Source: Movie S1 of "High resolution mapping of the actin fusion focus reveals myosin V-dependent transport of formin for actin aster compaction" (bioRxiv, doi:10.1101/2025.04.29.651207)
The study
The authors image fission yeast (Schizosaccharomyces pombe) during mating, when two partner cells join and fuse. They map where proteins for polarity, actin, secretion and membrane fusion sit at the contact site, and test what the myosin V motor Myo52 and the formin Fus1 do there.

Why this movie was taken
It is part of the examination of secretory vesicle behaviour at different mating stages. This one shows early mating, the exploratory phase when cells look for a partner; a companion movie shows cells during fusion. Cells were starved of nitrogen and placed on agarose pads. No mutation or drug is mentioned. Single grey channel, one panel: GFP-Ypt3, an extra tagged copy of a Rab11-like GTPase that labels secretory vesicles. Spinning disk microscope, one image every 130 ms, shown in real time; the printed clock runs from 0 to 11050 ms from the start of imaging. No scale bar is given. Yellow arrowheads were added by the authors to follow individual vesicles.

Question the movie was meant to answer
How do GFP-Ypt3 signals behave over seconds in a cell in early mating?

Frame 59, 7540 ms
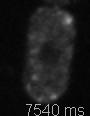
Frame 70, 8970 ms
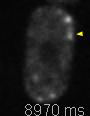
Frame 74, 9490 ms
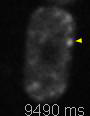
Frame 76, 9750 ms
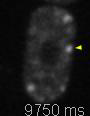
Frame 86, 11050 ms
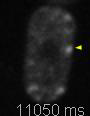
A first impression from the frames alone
A Ypt3 carrier emerges from the brightest cortical store and runs away from the pole, then halts beside the dark central region. Seen: the store becomes two-lobed around 8320-8450 ms. One lobe separates and moves along the cortex with near-pauses and fast steps. It stops at mid-cell from about 10,010 ms, then slips back slightly. The store stays compact behind it. Background: secretory vesicles are normally described as moving on formin cables toward growth sites, and myosin V walks toward the barbed end. A departure from a store was therefore not predicted by simple delivery. Inference: the store may be a reversible holding site whose vesicles can be recaptured onto a cable nucleated at the other pole, letting a searching cell redistribute secretion. Passive cable retrograde flow seems too slow for the fastest steps. The carrier may instead have passed over the store without having been held there.

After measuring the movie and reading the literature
A vesicle spot leaves a yeast pole, then stops
In one fission yeast cell looking for a mate, one of three marked runs of a secretory-vesicle marker starts beside a bright patch near a cell end, moves along the cell edge at motor-like speed and parks beside the cell middle, but the brightness does not show that the patch had been storing it.

The claim that the bright spot was a store is not supported by the test the movie allows. If a vesicle cluster had been held there, the spot should dim by about the carrier's 56-74 units when it leaves. The store box read 85-116 shortly before, rose to 123-138 three frames before the split, and still read 111-131 with the carrier gone. This favours arrival from another focal plane or passage over the spot. It is a weak test, because the spot also changes by 50 units or more with no visible departure. I did not check for a whole-cell focus change.

The movement itself is real, in one cell. Of three arrow-marked runs, two go toward the top pole and this one goes away. One bright cortical GFP-Ypt3 spot becomes two at frame 65; the lower one runs down the side for 1.7 s and stops beside the dark, nucleus-like region from frame 78. Steps range from 0.5 to 4.0 pixels per frame against 0.2-0.3 jitter, so pauses and bursts are not measurement noise. It drifts back about 3 pixels in the last three frames.

The speed fits a motor: about 1.7 um/s with the bar of Fig 3B, about 1.2 for an ordinary cell length, like Myo52-carried exocyst dots and the first poleward carrier here. It is well above published cable flow. Motor, cable and cause are untested.

A second candidate, at the bottom-right pole, is weaker than I first wrote. A lobe appears around frame 17 and a spot turns up 13 pixels away by frame 29 and stays. But the box that dims contains the lobe, the arrival box gains far less than is lost, and the source region swung just as widely before. In late mating (S2, one cell) no spot could be followed away.

Motion away from one pole need not surprise: the cell has bright cortical sites at both ends, and exploratory mating zones come and go. A cable from the far pole would make this ordinary delivery, although the carrier stops short.

The authors marked this carrier and count such runs, about two per cell per minute, without direction; Fig 3B shows only the poleward run. Their text reports Myo52 dots emanating from a formin-chimera focus in mitotic cells. What remains new is the direction and halt of one run. Volumetric tracking or photoactivation of the spot would decide.

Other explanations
(1) Reversible store, vesicles recaptured, about 20-25%. FOR: one peak splits into two (1 event); a candidate second event at the bottom right: lobe in frames 17-18, at (97,52) in 22-25, intermediate (97,42) in 28, then (99,39) from 29 to about 52. AGAINST: top spot lost no carrier-sized signal. At the bottom the box that fell from 138 to 35-46 (frames 24 to 28-30) includes the lobe itself, while the arrival box rose only from about 14-27 to 33-41; the bottom-right box had already swung 134 to 74 to 138 and later returned to 93; the main bottom spot stayed visible. Signal was not conserved.
(2) Carrier from another plane or passing over the spot, about 55-60%; compatible with the main explanation. FOR: a nearly carrier-sized rise (+53) in the store box at frame 62 and net gain after the split. AGAINST: no incoming track resolved in frames 55-61; an object that defocused near 56-58 and returned would look the same.
(3) Passive retrograde cable flow, under 5%: published flow from about 0.1 um/s (about 0.3 average is recalled background), several-fold below the mean here.
(4) Diffusion or drift, under 5%: 13 of 13 steps run down the cell, other spots still.
(5) Overlay, compression, bleaching or stage artefact, under 2%: luminance track, arrows masked, drift <1 px.
(6) Two carriers or a tubule: a faint spot lies at y 28-32 in frames 71-86, but weak signal was near y 30 in 51-57. Possible for a minor part.

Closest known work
NEAREST: the source preprint (text passages and Figs 3, S4, 7 opened): same movie and carrier, marked and of the kind it counts, direction not discussed. Its S7 shows Myo52 dots leaving a formin focus, but with an artificial Fus1 chimera in mitotic cells. Left as new: only the direction, halt and slight slip back of one run in one cell.
PMC3386988 (opened, passages): Myo52-carried exocyst dots at about 1.2 um/s; same speed class, described toward cell tips.
PMC4833314 (opened, passages): Syb1, Bgs1 and Ypt3 puncta move fast and directionally in dividing cells; same cargo, toward the division site.
PMC6070293 (opened, passages): exploratory mating patches with about 60 s modelled lifetime, occasionally more than one at a time; no vesicle tracking.
PMC2605553 (opened, passages): For3 cable flow from tip to centre; much slower.
PMC9671497 (opened, passages): budding yeast vesicle timeline; no departures in the passages returned.
PMC8015250 (opened, passages): cables in nuclear movement; not about departures.
PMC9671092 (abstract only): vesicle clusters at the Fus1 focus.
No opened passage describes a Ypt3 carrier leaving a cortical spot during mate search; the search covered open papers' titles and abstracts only.

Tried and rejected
Two-Gaussian fits of store plus carrier were unstable next to the arrow and were replaced by masked boxes and apertures. A halt at an older spot was dropped: faint peaks lie near y 48-51 in many earlier frames, but at a low threshold in a field full of such peaks. One rotational sense for all cortical carriers was seen in the kymograph but rests on about four tracks. The second left-side carrier (frames 29-41) could not be followed over the pole into the store. In S2 the authors' inward runs were visible in the polar kymographs, so the method can find fast runs; no clean outward run was found. My earlier reading that the bottom event shows signal transfer is withdrawn: the losing box contains the lobe, and gain did not match loss. Not run, for lack of calls: a whole-cell focus check around frames 56-66.

